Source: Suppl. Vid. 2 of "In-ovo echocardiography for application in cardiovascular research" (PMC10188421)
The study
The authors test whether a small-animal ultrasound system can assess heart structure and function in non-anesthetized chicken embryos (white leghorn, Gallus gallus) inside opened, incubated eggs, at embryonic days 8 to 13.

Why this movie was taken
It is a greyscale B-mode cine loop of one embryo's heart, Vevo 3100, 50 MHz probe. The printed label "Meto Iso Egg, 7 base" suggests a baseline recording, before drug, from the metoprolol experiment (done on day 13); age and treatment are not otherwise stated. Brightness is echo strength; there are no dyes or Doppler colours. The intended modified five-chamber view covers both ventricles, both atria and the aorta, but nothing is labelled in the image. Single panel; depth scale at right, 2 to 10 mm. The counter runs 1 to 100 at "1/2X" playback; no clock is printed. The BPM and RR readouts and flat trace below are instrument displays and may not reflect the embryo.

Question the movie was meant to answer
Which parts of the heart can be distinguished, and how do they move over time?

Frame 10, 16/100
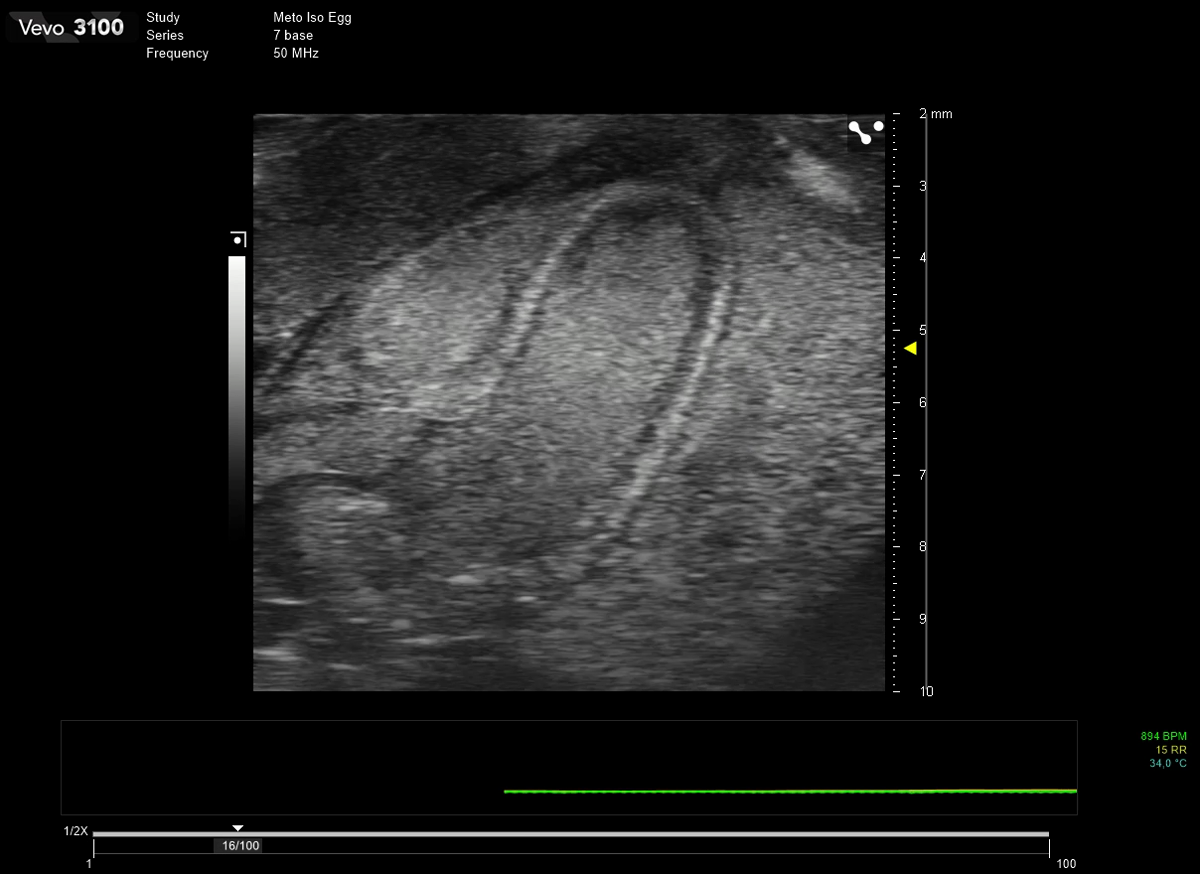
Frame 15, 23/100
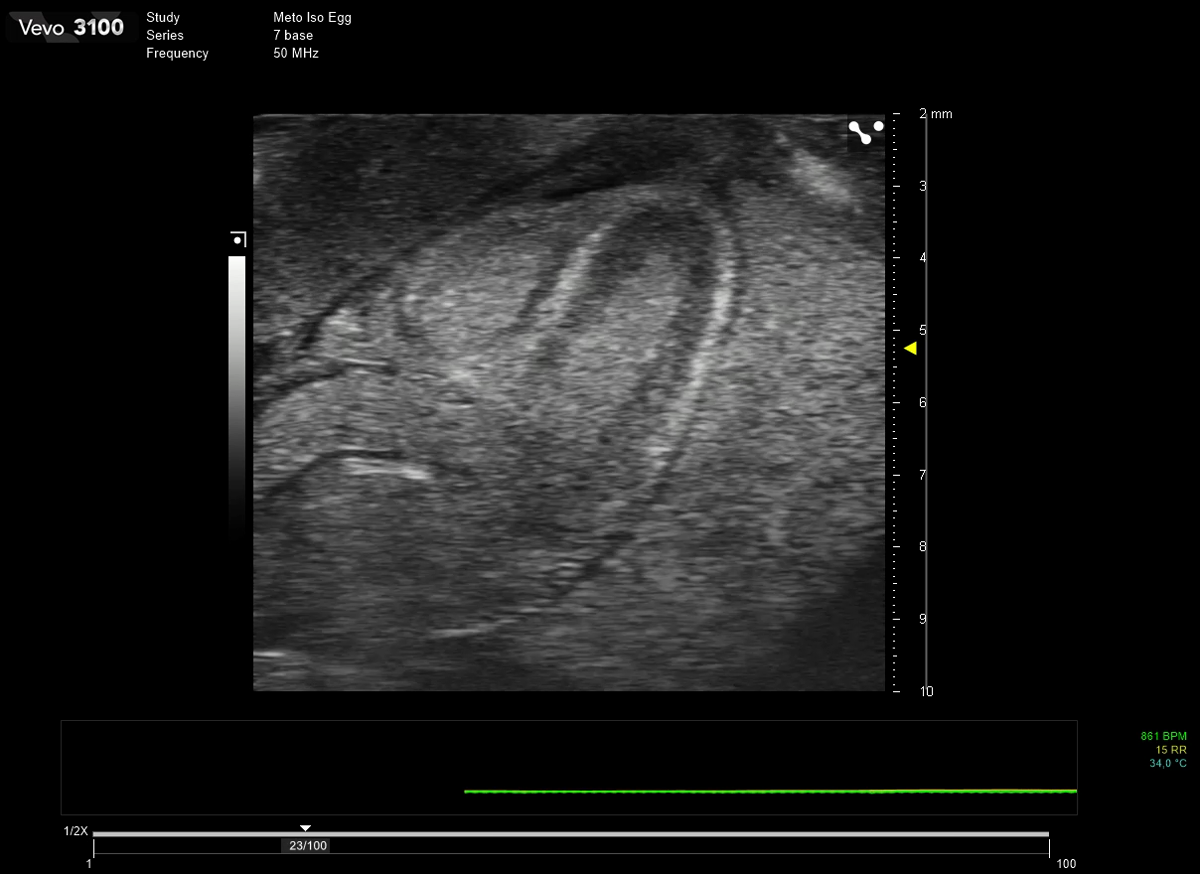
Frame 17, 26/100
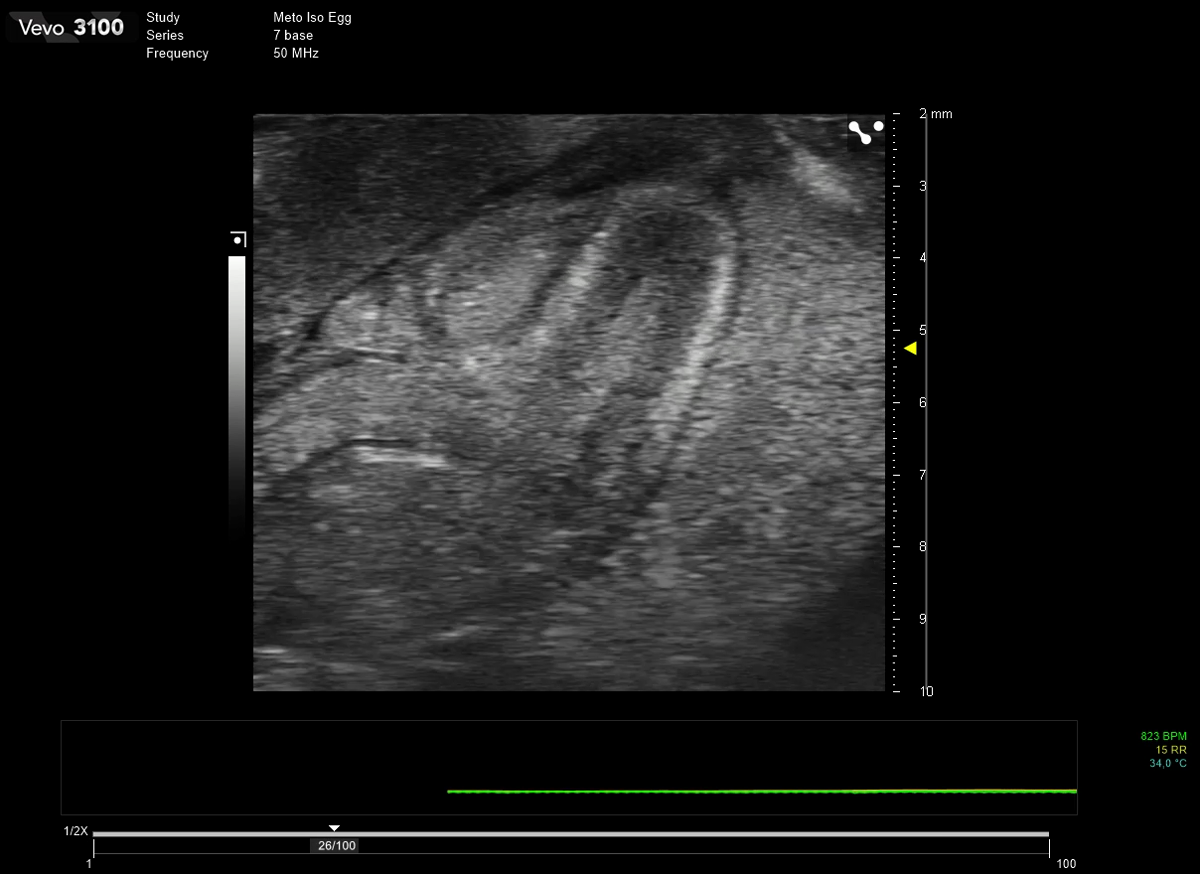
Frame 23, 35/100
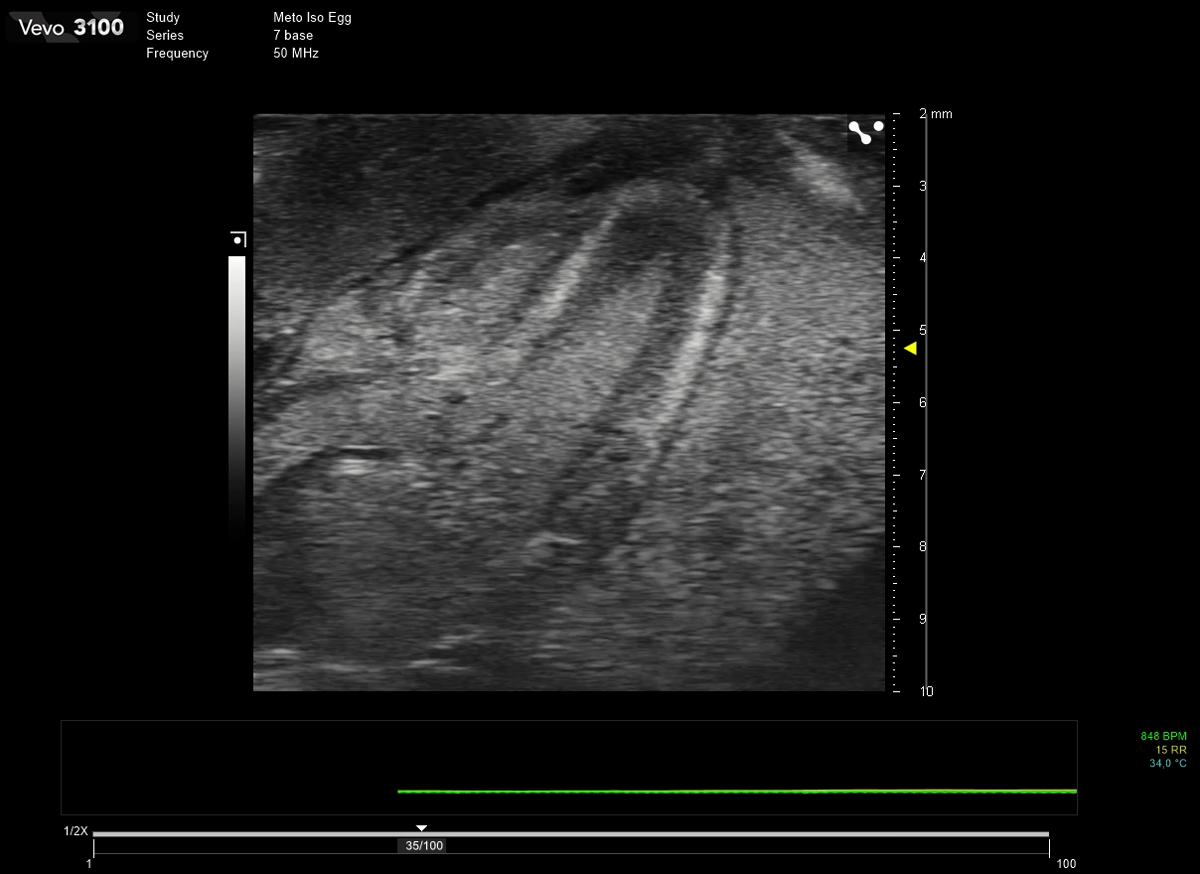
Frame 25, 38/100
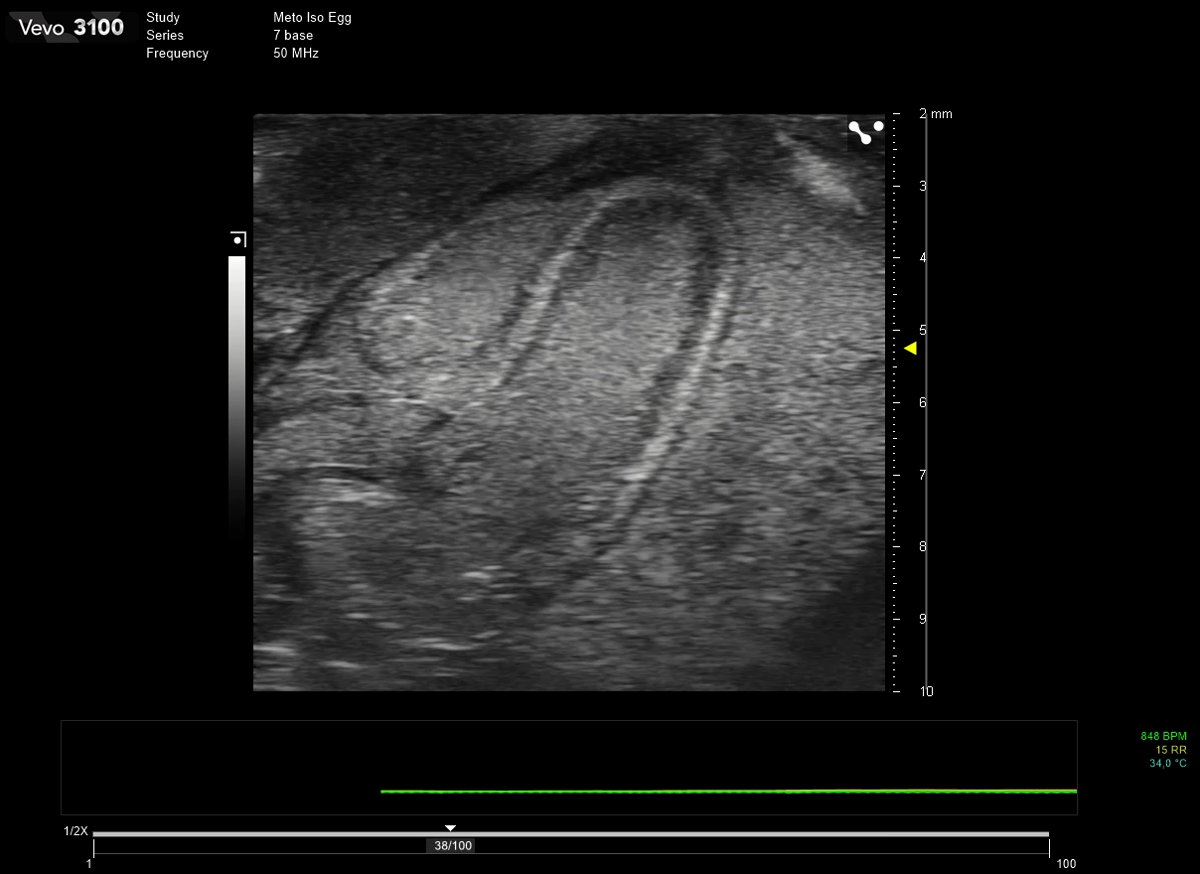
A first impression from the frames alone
A basal patch contracts to a bright spot after each late filling step and re-expands during ejection, as a right atrium would. Seen: at frames 12, 27, 43 and 58 (18, 41, 64 and 86/100), just after the fast base motion, this patch is a small, intense spot. During ejection (frames 14-18, 31-35, 48-50, 61-66) it becomes a larger, dark-edged, roughly triangular speckled area. The spot therefore recurs about every 22-23 counts. Known: an atrium is smallest after its own systole and fills during ventricular systole. Inference: this may be right atrium or its appendage, with wall folds packed together when emptied. It could be the clearest sign of atrial contraction in the movie, and it would name the chamber the notes left unidentified. An outflow vessel (pulmonary trunk) would also widen in ejection, and tissue may pass through the plane.

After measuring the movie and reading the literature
Right atrium probably empties and refills each beat
In one ultrasound loop of a chick embryo heart, a blood-filled pocket where the authors' figures label the right atrium shrinks as the ventricles fill, reappears as a bright spot when they are fullest, and swells again as they eject, in all four beats seen, as a normal atrium would, though its blood flow was not measured.

The test that would settle this, blood flow inside the patch, cannot be done on a greyscale file. What follows is shape and timing in one embryo.

The cycle is real. A box over the spot is brightest in frames 12-13, 27-28, 43-44 and 58-60 and nowhere else, in 4 of 4 filling phases, with static tissue flat and no saturation. The triangle alternates with it, and both repeat every 23 counts. Traced area falls from about 0.9-1.05 mm2 to 0.2-0.35 mm2 in 2 of 2 beats traced, one on shuffled panels.

One part of the description is wrong. The patch does not shrink into the spot. It nearly vanishes first, and the spot follows 3-4 counts later, when the left ventricle is at 97-100% of its width, in 4 of 4 phases. Walls folded together should be brightest when the pocket is emptiest, so that explanation fails on order. Blood returning to a re-opening pocket fits better, but the cause of the brightness is untested.

The atrial identity is likely, not proven. The pocket is lost at 61-80% of ventricular filling, not at end-systole, and is largest around or just after the ventricular minimum. This is mid to late filling, so passive emptying and active contraction cannot be told apart. Base motion also contributes: a box that follows the base keeps about three quarters of the fixed box's drop. An outflow vessel remains possible. Vessel-like ovals in the metoprolol-labelled movie jump in size within one or two frames at ejection and then shrink gradually, unlike this slow growth, but those sizes are by eye and the ovals are themselves unidentified.

The source paper prints 'RA' at this position in Fig. 2a and 4a, and measures a faster late inflow, attributed to atrial contraction, in Fig. 5 and 8. The baseline pair in Fig. 8 looks like this recording: the triangle is visible at end-systole and inconspicuous at end-diastole, without label or comment. The text and figures read give no right atrial area or timing. The nearest opened paper, PMC6889516, already shows chick atria and ventricle alternating, with the appendages contracting strongly, at an earlier stage.

No other movie shows the spot (0 of 3), one of them not testable. The finding is most likely an ordinary right atrial cycle, with a correction to what the bright spot means.

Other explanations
1. Pulmonary trunk or other outflow vessel, about 15%. For: Fig. 6b puts the pulmonary artery at this edge in a shifted plane; the spot appears close to ejection onset. Against: in 4 of 4 phases the spot appears with the LV index still at 97-100%, and growth is slow, 0.3 to 1.0 mm2 across ejection, peaking at or after the LV minimum. Comparison: the upper oval in MOESM6 jumps from about 40x35 px (frame 18) to 65x42 (19) and 80x50 (20), and shrinks from about 70x50 (3) to 48x40 (7) and 40x32 (13) (by eye). This is an arterial-like fast rise and gradual decline, unlike the patch. Its identity is also unproven; automatic segmentation of the lower oval leaked, and both structures are fairly large near the LV minimum, so this comparison is only suggestive.
2. Sliding of the base as the main cause, about 10% alone and certainly a contributor: the motion-following box keeps about three quarters of the drop (28 of 37 grey levels), and traced area still changes about three-fold (2 beats).
3. Packed wall folds as cause of the brightness, about 10%: wrong order in 4 of 4 phases.
4. Gain, saturation or display artefact, under 2%.

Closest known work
PMC6889516 (opened, passages) is nearest: 4D ultrasound of HH25 chick hearts shows atrial contraction in synchrony with ventricular relaxation and vice versa, quick atrial relaxation after contraction, and strongly contracting appendages (32% of atrial stroke volume from 20% of volume). Same: alternation of atrium and ventricle. Different: unseptated heart, tracked volumes. What is left as new here is only a two-dimensional view in one older embryo and the brief bright spot.
PMC10188421 (source, opened): RA labelled in the same view, A wave measured; no right atrial area.
PMC9047544 (opened, passages): right atrial ligation with Doppler of atrioventricular flow; not this motion.
PMC6527763, PMC10122626, PMC13207719: search results only, not opened.

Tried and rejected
Automatic trace of the membrane above the aorta jumped between lines; not used. Brightest-hinge tracking hit the window edge; dark-line hinge used, frame 19 wrong and interpolated. LV width index is relative (half-range threshold), so a second, fixed-threshold index was run: same order. Segmentation of MOESM6 ovals leaked; replaced by sizes read by eye. Counter first mis-scaled, then matched to printed counts. My first version said shrinkage began late in filling in all phases; narrowed to mid to late after a check. 'Packed folds' rejected on order. Searches found no report of the bright spot.

